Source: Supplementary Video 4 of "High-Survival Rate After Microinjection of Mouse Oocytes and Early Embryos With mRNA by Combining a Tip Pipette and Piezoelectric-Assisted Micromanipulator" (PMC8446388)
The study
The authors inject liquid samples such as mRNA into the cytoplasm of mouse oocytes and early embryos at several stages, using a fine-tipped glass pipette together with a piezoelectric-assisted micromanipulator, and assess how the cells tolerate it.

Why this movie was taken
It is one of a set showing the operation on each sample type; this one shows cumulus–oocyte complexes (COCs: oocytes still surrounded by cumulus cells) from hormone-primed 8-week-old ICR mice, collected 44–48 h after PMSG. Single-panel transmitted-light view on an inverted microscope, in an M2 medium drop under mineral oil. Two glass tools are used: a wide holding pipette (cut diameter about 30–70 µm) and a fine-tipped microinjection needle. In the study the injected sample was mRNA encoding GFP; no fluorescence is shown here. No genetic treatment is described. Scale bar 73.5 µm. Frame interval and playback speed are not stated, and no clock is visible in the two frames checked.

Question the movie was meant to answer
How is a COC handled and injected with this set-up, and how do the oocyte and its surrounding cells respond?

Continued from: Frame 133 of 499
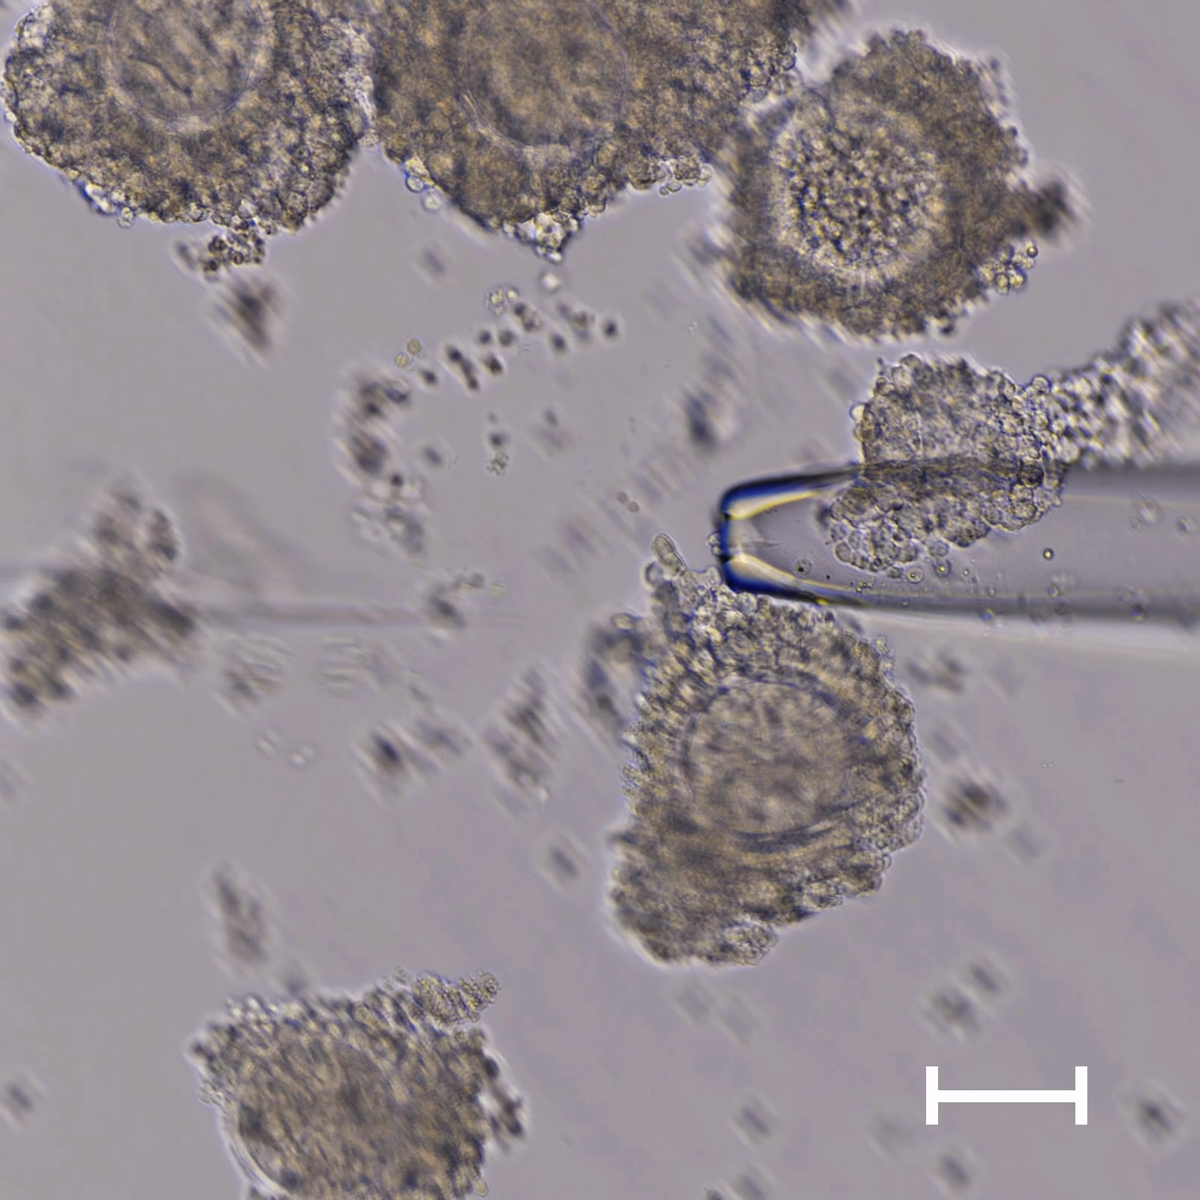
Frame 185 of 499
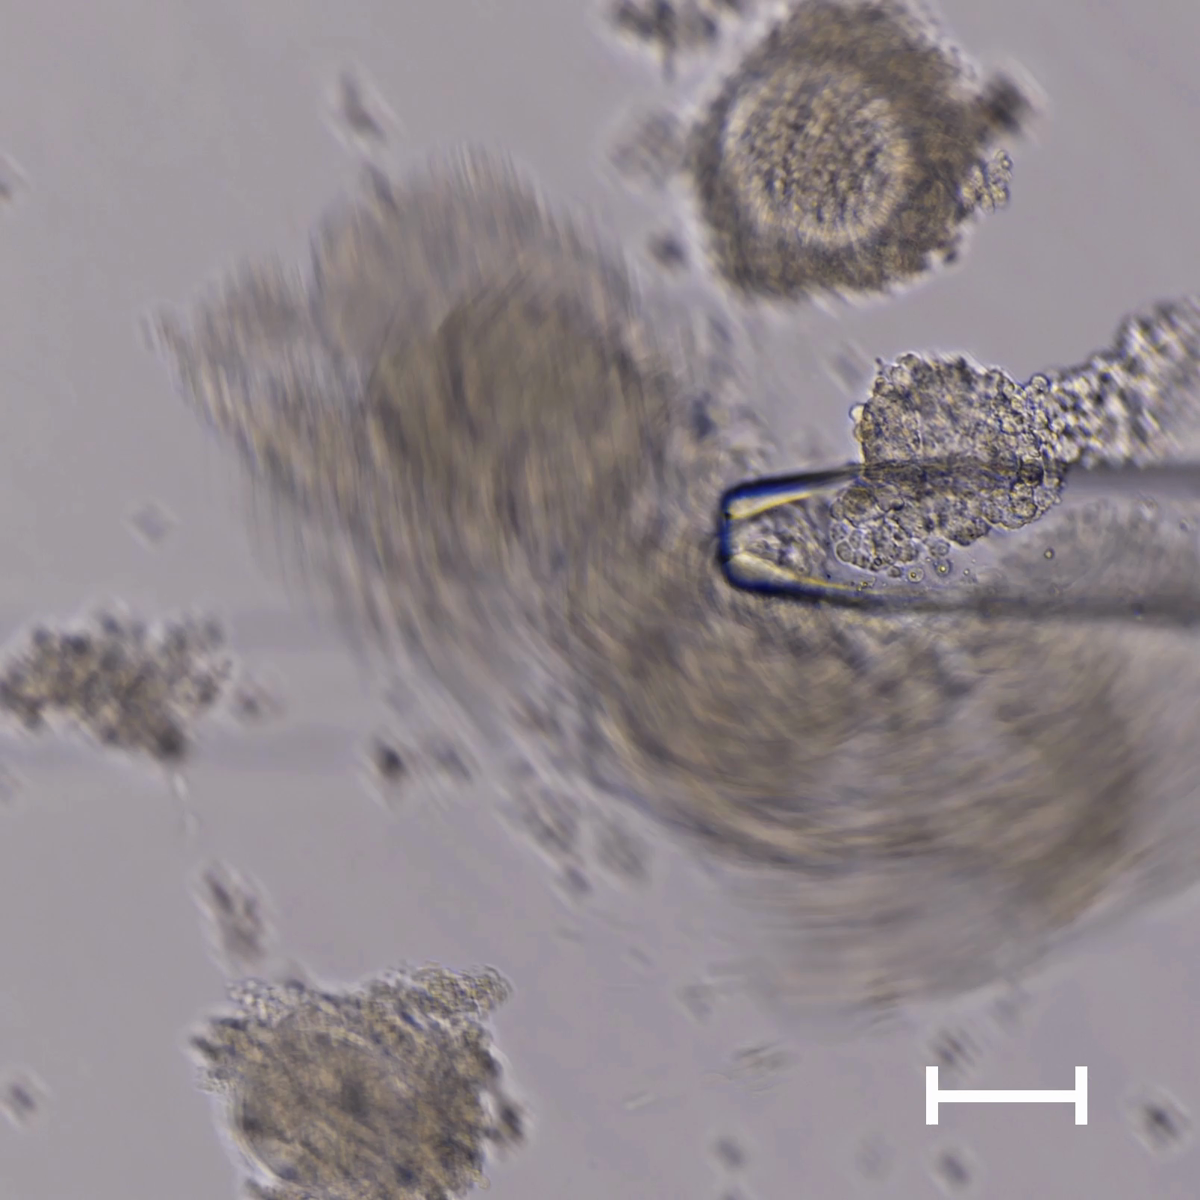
A third complex now takes its turn, and its oocyte deforms under the needle much as the earlier two did, probably a third injection. It docks with a round oocyte inside a distinct zona, which narrows along the needle axis from about 67 to 54 µm and notches on its needle-facing side as the loose cells riding on the shaft come some 50 µm closer. That is more than the thickness of coat in the needle's path, so the tip probably reached the oocyte, unless those cells slid along the glass. The oocyte then partly rounds up while the shaft barely advances, which fits either puncture relieving the load or slow relaxation of the cortex and zona. The hidden tip leaves penetration and delivery unproven.

The earlier complex rests nearby with its coat cohesive, joined to the new one by a thin cumulus strand. Finally, the treated complex and its attached neighbours sweep off rapidly together, suggesting that their coats adhere. Motion blur prevents any judgement of the newly treated oocyte's integrity.

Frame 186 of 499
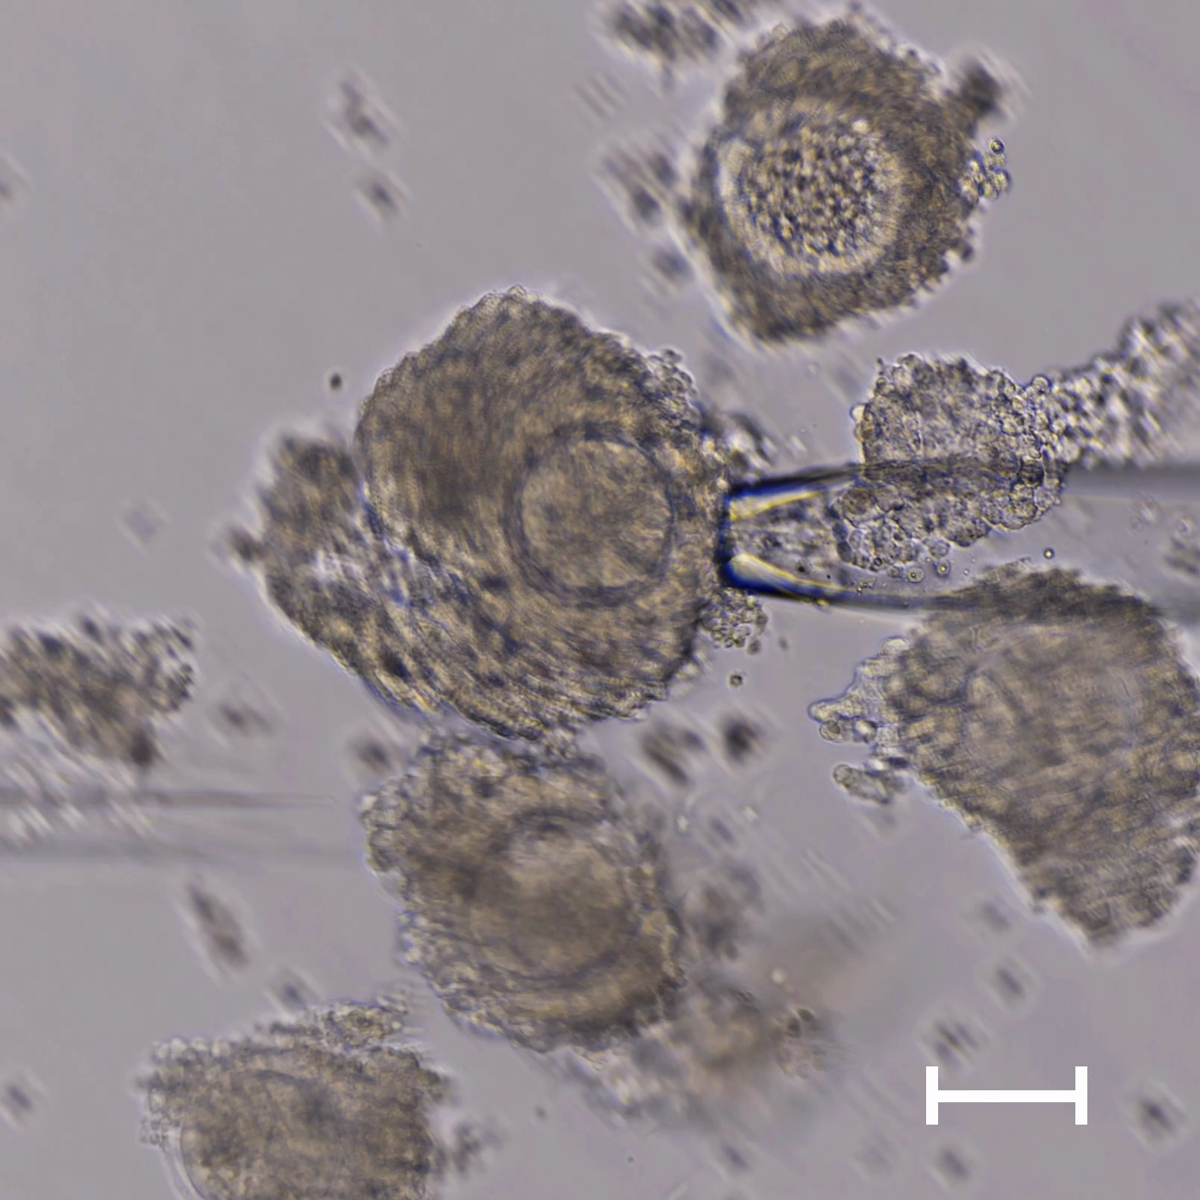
The swept group breaks up into separate complexes, so adhesion between coats is weaker than adhesion within each one. One complex now sits at the pipette mouth and another touches its coat, while a third lies apart beside the pipette, its cumulus drawn into a ragged fringe facing the gap. Those outer cells were probably pulled out as contacts gave way. This tempers the earlier inference that the coats adhere: the link exists but breaks easily.

The complex at the mouth probably came from the upper part of the blurred group, since both carry a similar side clump, and suction then probably captured it. Its oocyte is round, about 70 µm across, within a continuous zona and a thick coat, and shows no compression. The needle is withdrawn and out of line, so nothing is being injected. The complex touching it trails a blurred cumulus lobe like the one on the treated complex, so it is probably the treated one; neither its oocyte nor the one at the mouth has collapsed.

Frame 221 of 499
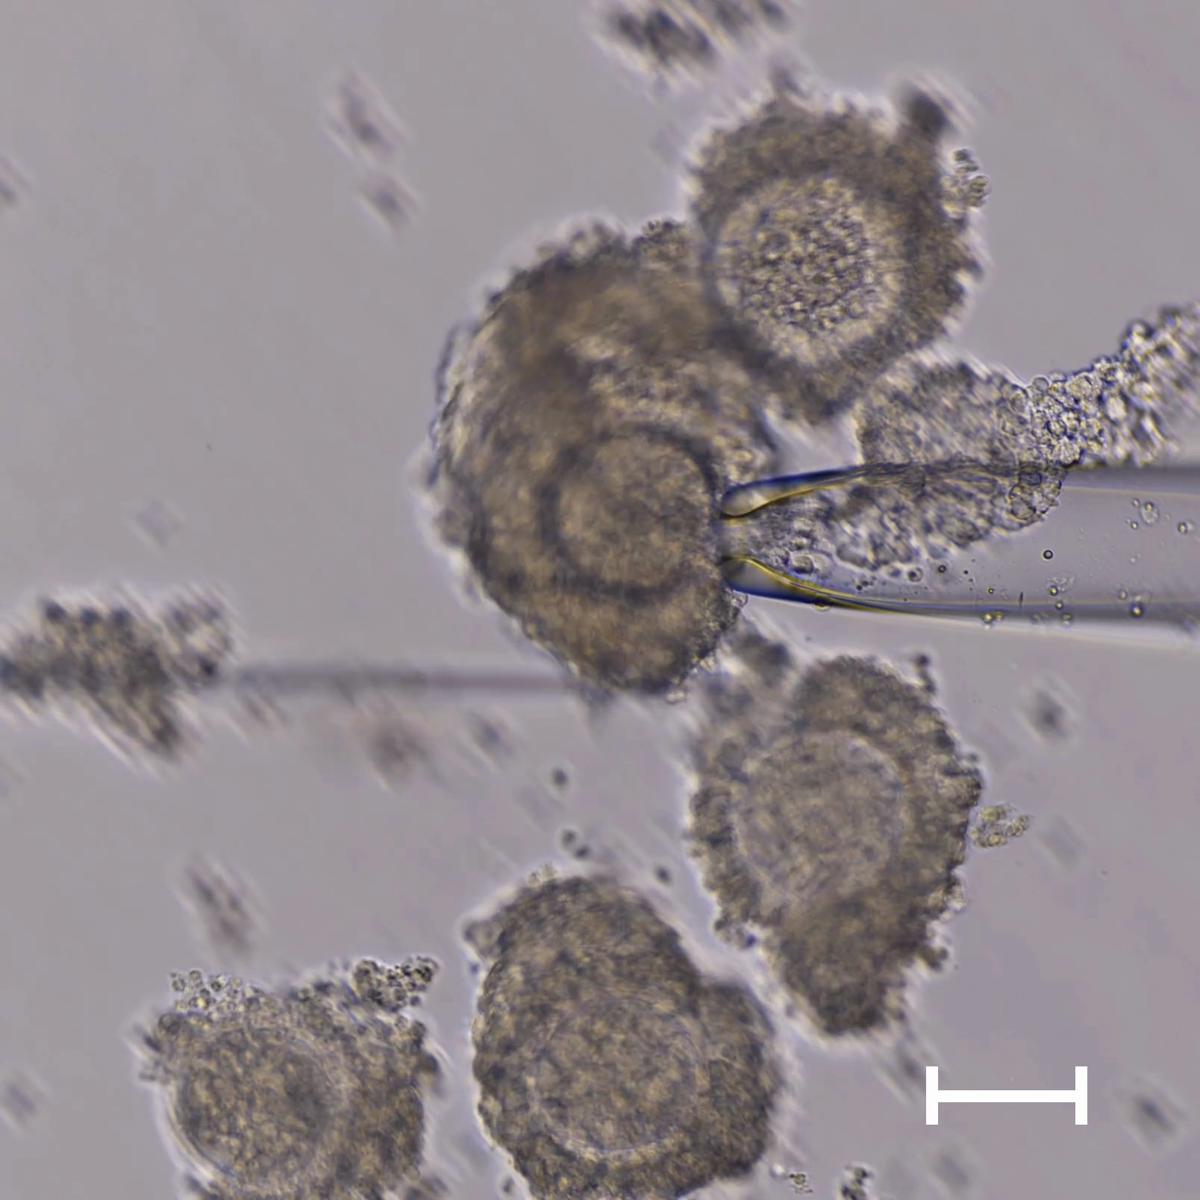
The held complex is being turned at the pipette mouth, probably because its thick coat is a softer but longer barrier than the thin side. The needle first presses into the cumulus. The loose cells on its shaft move closer and the coat bunches up, but the oocyte does not clearly narrow, so the coat may absorb most of the push. I see no convincing sign of injection.

The bulky lobe then disappears from the needle-facing side and the thickest coat comes to lie on the flank, leaving roughly 55 µm of cumulus in line with the oocyte, down from about 130 µm. The oocyte stays beside the mouth with its round outline, so suction holds it while the whole complex probably pivots.

The complex touching its lower edge is swept away quickly as the needle moves aside, parting cleanly with an intact round oocyte, further evidence that bonds between coats are weak. The complex beside the pipette later shifts away too, its coat still cohesive. The shaft ends at the held coat's lower edge.

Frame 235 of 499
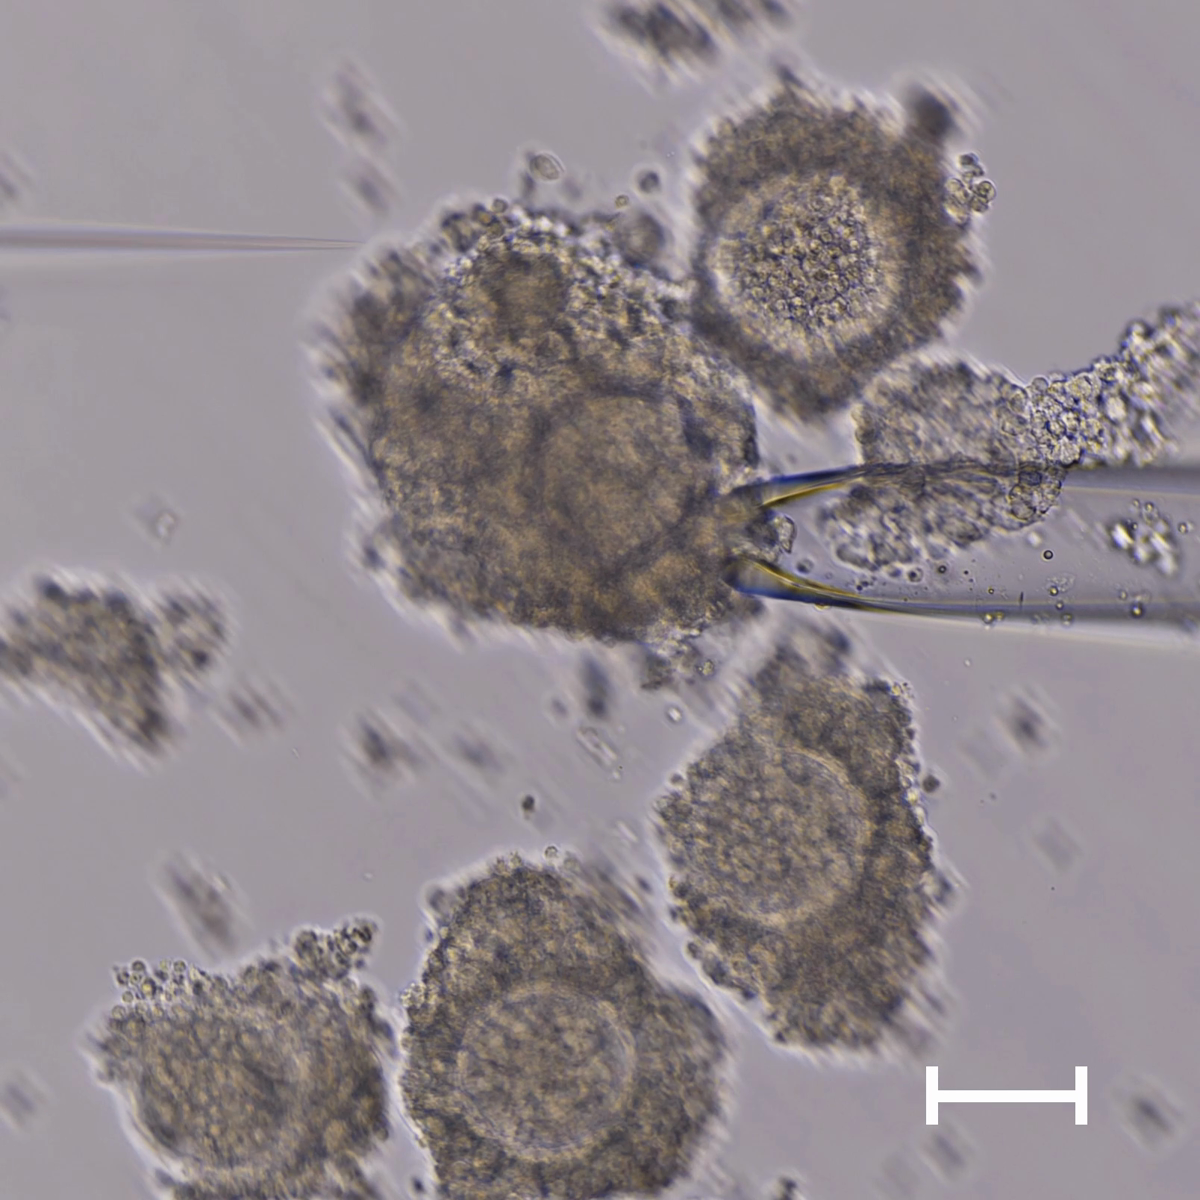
The holding pipette releases this complex and recaptures it in a new orientation, probably by a brief outward pulse followed by renewed suction. The complex quickly moves about 130 µm straight away from the mouth while loose cumulus cells scatter in the gap. It pauses as those cells gather toward the mouth, then turns and docks again. A fresh cell cluster deep inside the pipette supports inward flow.

The compact coat stays together throughout, and the oocyte remains round, about 70 µm across, so reversed suction spares both while shedding weakly attached outer cells. Some cumulus is now drawn into the mouth beside the oocyte.

Roughly 80 µm of coat now lies on the needle-facing side, more than before, so my idea that turning served to thin the barrier is not supported. The needle tip is bare and outside the coat, so this is not an injection. The loose clump still rides on the shaft during the exchange and probably leaves view as the needle withdraws, but its distance from the tip has changed, so it slides on the glass and makes my earlier estimates of needle advance less reliable.

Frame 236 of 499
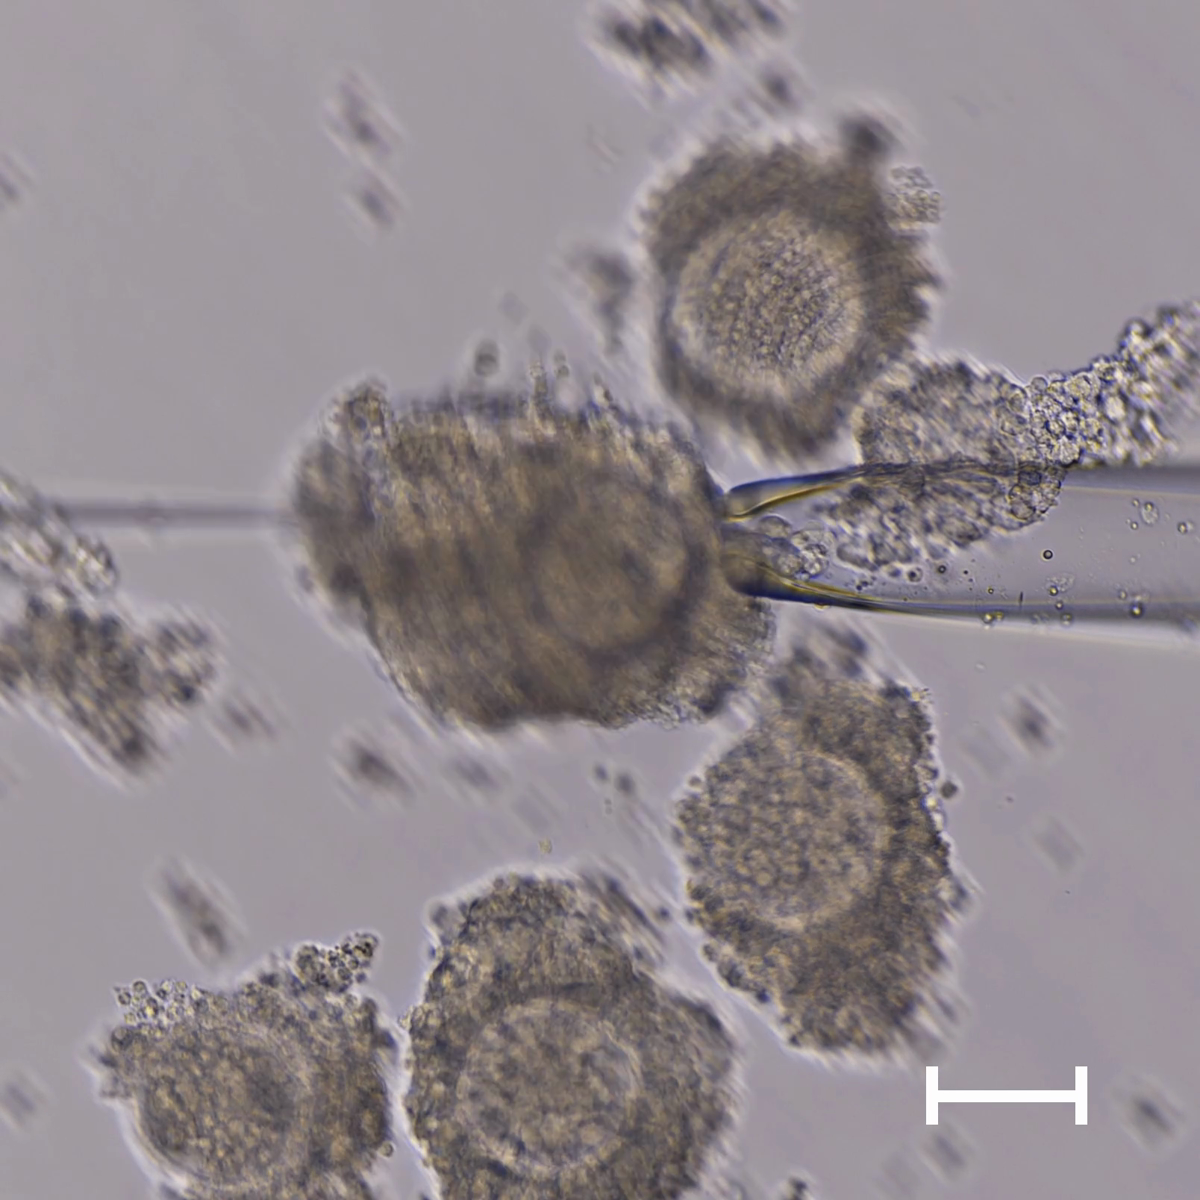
The held complex is being brought into line for injection. In one rapid step, still blurred by motion, its oocyte moves about 40 µm to sit almost opposite the pipette mouth, and the needle shifts sideways to the same level. The downward-moving needle probably dragged the coat while suction held the other side as a pivot. The coat's bulky upper part flattens and small cell tufts trail from that edge, as expected if weakly bound outer cells lag behind the cohesive core. More cumulus lies inside the mouth, so suction is probably pulling in this soft tissue.

The shaft now meets the outer cumulus and its tip is hidden. About 110 µm of coat still separates that surface from the oocyte, which stays round, so there is no sign yet of load on the zona. Loose cells are in view against the shaft again, as expected if the clump stayed on the glass while the needle was withdrawn. The neighbouring complexes shift separately and stay intact.

